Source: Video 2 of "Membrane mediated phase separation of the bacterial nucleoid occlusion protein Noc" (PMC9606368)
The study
The authors work in vitro with purified Noc, a bacterial nucleoid occlusion protein of the ParB-like family. They image it by confocal microscopy in different buffers and with model membranes, and ask how it organises itself and how it interacts with lipid membranes and the division protein FtsZ.

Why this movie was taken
The supplied caption gives only the video number. From the appearance and the text, it is most likely a time-lapse of purified Noc labelled with Atto488 (green), taken to examine the material behaviour of the protein. No cells are filmed. There is one panel and one colour; black is background with little labelled protein. It is unsure whether the sample is in bulk solution or on a membrane-coated surface, and the exact protein concentration and buffer are not stated. There are 20 frames; the printed clock runs from 0 to 342 s, so about 18 s apart if evenly spaced. The scale bar length is not given, and the bar is drawn at different lengths in the first and last frames, so it should not be used for measuring.

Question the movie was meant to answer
How do the shape, size, position and contacts of the green areas behave over time, if they change at all?

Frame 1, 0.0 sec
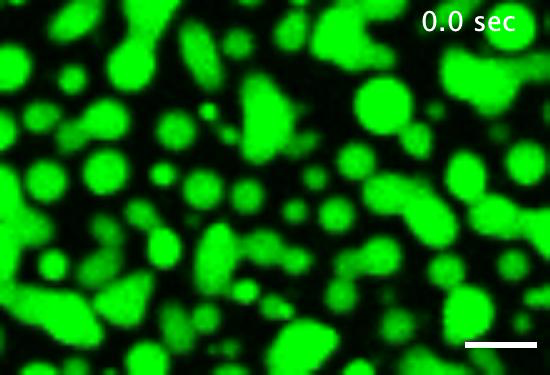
Noc, the purified protein labelled here with Atto488, has already separated into dense, protein-rich bodies surrounded by a dilute phase that holds little labelled protein. In Bacillus-type bacteria, Noc binds many specific DNA sites, can spread from them as a CTP-dependent clamp like other ParB-family proteins, and attaches to the membrane through an amphipathic helix. This limits FtsZ migration from the division site over the chromosome, although no direct Noc–FtsZ contact had been reported (PMC7858058). A relative, Bacillus ParB, forms droplets without DNA, mainly through electrostatic contacts between its own molecules (PMC11317135). Similar weak contacts, probably strengthened by crowding or low salt, could condense Noc here.

The movie can test whether these bodies are liquid. Surface tension should round a liquid droplet and merge touching neighbours, whereas a gel or solid aggregate would hold irregular shapes and stay stuck at its contacts.

At the start, many isolated bodies are nearly circular, as expected for droplets with a fluid interface. Others are elongated, lobed or joined by necks, including a bent chain of three, which suggests fusions caught partway. Arrested contacts, or droplets overlapping at different depths, could look the same, and the dimmer bodies may simply lie out of focus. A single frame cannot decide; relaxation over time would.

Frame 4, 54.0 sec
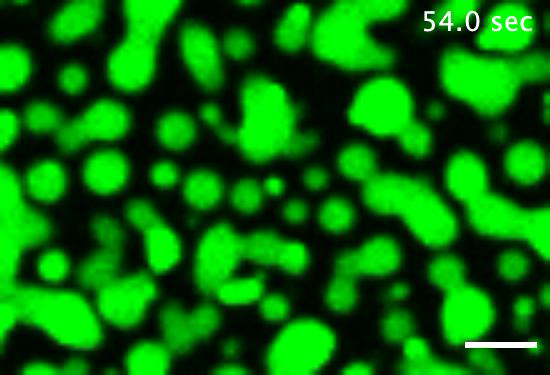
Noc's condensed phase behaves like a viscous liquid: small droplets join larger bodies, and the merged shapes relax over tens of seconds. A droplet with a small bud becomes one round droplet by 36 s. A newcomer touches the shoulder of the half-moon-shaped body at 36 s and is largely absorbed by 54 s. The large round body becomes knobbly at 36 s as several newcomers meet its edge, and it is already smoother at 54 s. The large angular body at the bottom smooths into an oval. Surface tension probably drives this, with weak Noc–Noc contacts breaking and re-forming so that protein can flow.

Next to the tall body near the centre, a newcomer lands on the end of its side arm at 18 s and blends in, while a droplet below lengthens as it takes in another and reaches the tall body's base. These additions are beginning to link separate droplets.

Several small droplets appear abruptly in gaps or against larger bodies, so they probably settle into the focal plane rather than nucleate there. The established bodies barely move, as if resting on a surface. A bent, three-lobed chain that receives nothing hardly changes, which weakens the idea that every neck is an active fusion; high viscosity, surface pinning or overlap in depth could explain it.

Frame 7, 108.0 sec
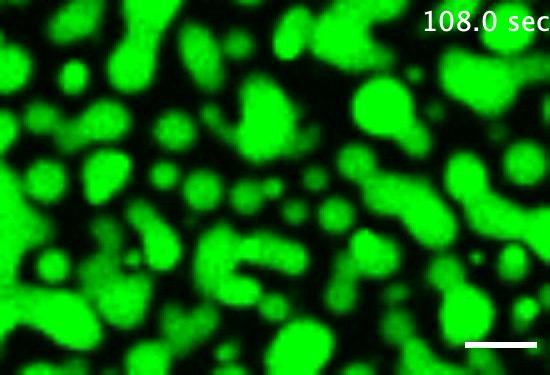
Noc droplets that were separate at the start now join into one C-shaped body, because arriving protein widens the links between them. The tall body, its dim side arm and the droplet at its base become continuous by 108 s, helped by a bright newcomer that lands on the arm at 90 s. The large round body absorbs its earlier knobs and regains a smooth edge by 90 s.

Other arrivals show the same flow. A bright droplet appears in a gap at 72 s, sits on the shoulder of a lobed body by 90 s and partly blends into it by 108 s. Another lands on a small round body by 90 s, and their joint outline becomes a smooth oval within about 18 s. To the left, a round droplet becomes lopsided, its short axis falling to about 0.74 of its long axis, probably because newcomers have joined it.

The most recent arrivals still stand out as bright patches at 108 s. If the dense phase has one protein concentration, this probably reflects thickness or focal height, although newcomers may also be less bleached. Some isolated droplets dim while keeping nearly the same width, which fits thinning, bleaching or a slight focus change better than sideways spreading.

The lower lobe of the bent chain and several older necks change little. Because similarly small newcomers reshape quickly, bulk viscosity alone explains this poorly; surface pinning, overlap in depth or hardening with age remain possible.

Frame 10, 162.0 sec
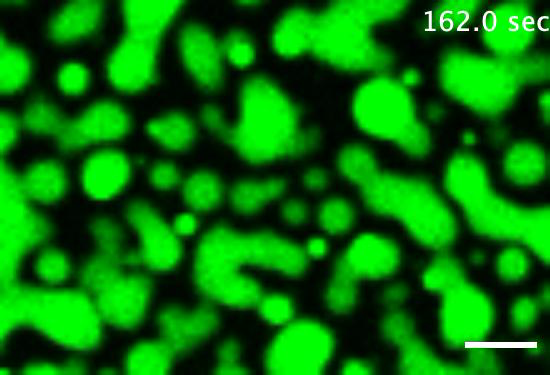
Noc condensates are completing some of their earlier fusions, at a pace set by viscosity and surface tension. The left-hand droplet that had become lopsided is now only slightly oval, its axis ratio rising from about 0.74 at 108 s to 0.85 at 162 s. The C-shaped body loses its internal bright patches and smooths its contour, and a notch fills where two lobes join on the right. The brightness of those patches therefore fades within tens of seconds, probably as the protein flows into the host and evens out in thickness.

Larger bodies fuse too. Near the top, an oval droplet broadens its contact with the large neighbouring body. Below the C, a newcomer brightens a waiting droplet at 126 s, and signal then fills its gaps to the C's lower arm and to the large oval beneath, beginning a chain.

Other newcomers arrive. A small droplet touches a round one by 144 s, and the pair becomes a teardrop by 162 s; an older neighbouring pair blends into one tapered body. A small droplet seen above the C's right arm at 126 s lies off its tip by 144 s, perhaps the same droplet after a short shift, and it still has a distinct outline at 162 s. A thin film of dilute phase or a height difference could separate it from the C.

The C stays open, and the central body keeps its dim arms. Since neighbouring shapes relax, local surface pinning is a likely explanation, though ageing is not excluded.

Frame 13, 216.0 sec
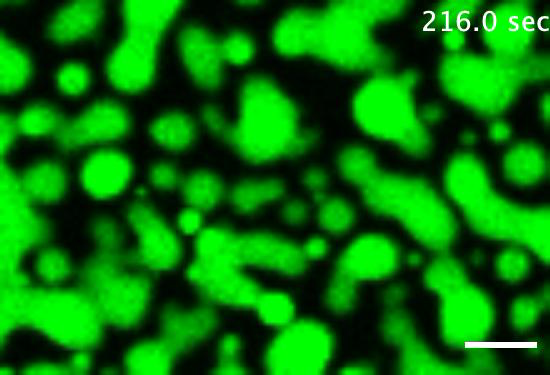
Noc condensates keep relaxing, and small additions finish faster than reshaping of whole bodies, as expected for liquids: in other condensates, fusion time rises in proportion to droplet radius (PMC8514506). A bump on the bright round droplet at 180 s is gone by 198 s, probably the tiny droplet seen nearby at 162 s. The teardrop is still slightly oval at 216 s, with an axis ratio of about 0.83. A bright newcomer on the dim body at upper left spreads into a more even oval over 36 s.

The C-shaped body now links to its neighbours. The bright droplet at its lower tip forms a broad neck with the C and another with the large oval below, making one chain by 216 s. To the left, two large bodies that were separated by a dark cleft also become broadly continuous. The C gains bright bulges on its outer curve at 216 s, and a dim droplet waiting beside it disappears, so fresh protein has probably joined there. Its inner gap narrows but stays open.

Contact again has mixed outcomes. A small droplet on the large round body becomes a pointed horn by 198 s that persists at 216 s, and the droplet at the C's right tip keeps a visible notch, although the notch has begun to fill. Because the same field contains rapid fusions, local pinning or height differences explain these delays better than uniform hardening.

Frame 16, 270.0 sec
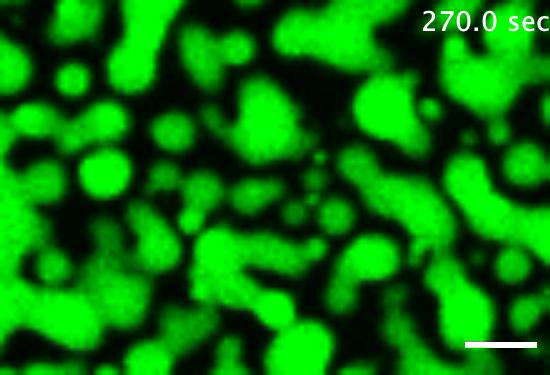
Noc droplets that had sat beside a neighbour for tens of seconds go on coalescing, slowly, so those delays were temporary. The notch between the C and the droplet at its right tip fills step by step and becomes a broad neck by 270 s. A small bright droplet likewise joins the dimmer body above it, with a clear neck by 252 s. The chain from the C's lower tip through its droplet to the large oval below also thickens. These necks widen gradually rather than opening in one step, which suggests slow flow between bodies already in contact, perhaps held back where their edges grip the surface. A thin film of dilute phase may have delayed contact, but it is too thin to resolve here.

Fresh arrivals can be faster: at upper right, a droplet perched on a host at 216 s is a broad lobe of it by 234 s.

Arriving protein also builds links: a bright patch at 270 s strengthens the bridge between the two upper-left bodies. Near the large round body, a dim droplet gains a bright newcomer at 234 s and is compact by 252 s, yet stays separate. The C's inner gap narrows a little more, but the C and other elongated bodies remain far from round, consistent with slow flow or pinning.

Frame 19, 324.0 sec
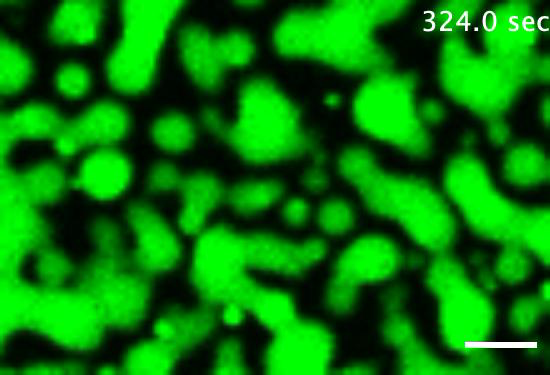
Noc condensates keep fusing as liquids, and new protein now seems to thicken some hosts more than it widens them. A bright newcomer lands on a dim round droplet by 288 s, half blends by 306 s and leaves a single brighter round droplet by 324 s, hardly wider than before. The neighbouring oval also takes in a bright patch while keeping its outline. Pinned edges on a surface would explain this, with added volume raising height, although a shift in focus could also brighten a droplet.

Fusions already under way progress: the junctions at the lower end of the small upper body and at the C's upper right tip even out, and the C's ragged lower corner smooths by 288 s. The chain at the C's lower tip also makes a broader junction with the large body below. The C's open gap shrinks only slightly, consistent with slow flow or pinning. Small droplets still arrive, including one that touches the C's lower edge at 324 s, so coarsening continues.

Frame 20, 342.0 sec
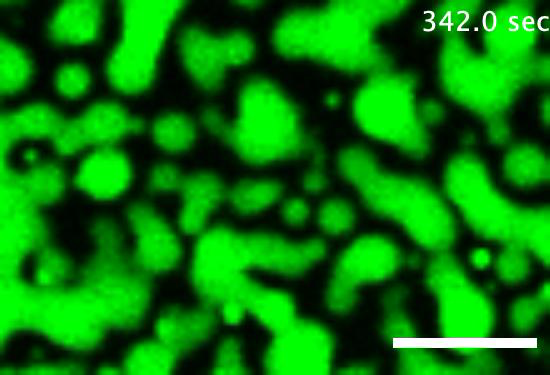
Noc condensates still fuse as liquids at the end of the movie, so their dense phase has not hardened throughout over 342 s. At left, the bright patch between two bodies evens out, and the tiny droplet that touched the bright round droplet is nearly absorbed, leaving a slight point. These small features reshape within about 18 s, much as they did early on. Other contacts do not finish in this interval: the droplet touching the C's lower edge remains a bright bump behind a shallow neck, and the paired bodies near the top keep a junction of about the same width. The long bodies and the C's open gap also hardly change; slow flow over larger distances and surface pinning remain the likely reasons.

Fresh protein also keeps arriving. At right, a bright round droplet replaces a faint one in a gap, either by landing on and absorbing it or by settling into focus, and other newcomers occupy a hole at upper left and brighten a dim droplet below it. The system is therefore still coarsening, not at equilibrium.

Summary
Purified Noc separates into a dense, protein-rich phase and a dilute one, probably held together by weak, reversible contacts between Noc molecules. Protein can flow within the dense phase, so surface tension rounds small droplets and joins those that touch.

At 0 s, many condensates are separate and nearly circular. By 108 s, several near the centre have fused into a C-shaped body. Between 108 and 216 s, a lopsided droplet at left rounds up, a lobed chain right of the C smooths into a comma, two large bodies at left merge, and the C links through a droplet to the large oval below. Small newcomers, probably settling from above, often blend into hosts within 18–36 s. Some side-by-side contacts fill more slowly: a droplet off the C's right tip from 144 s has a broad neck by 270 s.

By 342 s, the dense phase covers about 51% of the field, up from 43%, and the separate bodies fall from about 54 to 30. Many remain elongated. Slow viscous flow and surface pinning probably limit their rounding. Arrival and fusion continue to the end.

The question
Noc condensates change shape, size and contacts, but established bodies barely change position. They grow by taking in newcomers and fusing with neighbours, and their necks and notches smooth. The C's assembly (0 and 108 s), the left droplet's rounding (axis ratio about 0.74 at 108 s, 0.90 at 216 s and 0.95 at 288 s, a relaxation time near 95 s) and the joining at the C's tip (162 and 270 s) show this best. Even the C's inner gap narrows, to roughly half its starting area.

The movie clearly supports liquid-like coalescence, but answers the material question only partly. Incomplete rounding leaves viscosity, pinning and local ageing unresolved. It does not measure molecular exchange. Without a known scale, the relaxation time cannot be turned into a viscosity-to-tension ratio, and one focal plane cannot fully separate settling, spreading and overlap in depth.

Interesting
1. Relaxation is uneven. The left droplet rounds, whereas a small droplet joined to the large round body remains a tail at 342 s, its neck hardly widening after 108 s. Noc may wet and pin to the surface; I am moderately confident. Z-stacks on passivated, bare and lipid-coated glass, plus FRAP (fluorescence recovery after bleaching) in round and tailed bodies, would separate pinning from ageing.

2. Newcomers can blend within 18–36 s, yet the similarly small droplet at the C's tip takes over 100 s to fuse, its neck widening gradually. Size alone does not explain this. Two bodies pinned side by side may flow together more slowly than a droplet landing on top, or a dilute film may delay contact; confidence is low to moderate. Faster three-dimensional imaging, or bringing droplets together away from surfaces with optical tweezers, would test this.

3. Isolated droplets keep their width but lose signal: roughly 15% in some larger ones and 25–30% in some small ones. Bleaching, thinning, a small focus change or slow loss of protein through the dilute phase (Ostwald ripening) could contribute, so coalescence and arrival are the visible route of growth but ripening is not excluded. An apparently isolated droplet at upper left actually grew after 90 s, probably by taking in a newcomer. Tracking droplet volumes for hours, with unbound protein washed out and a bleaching control, would test it.

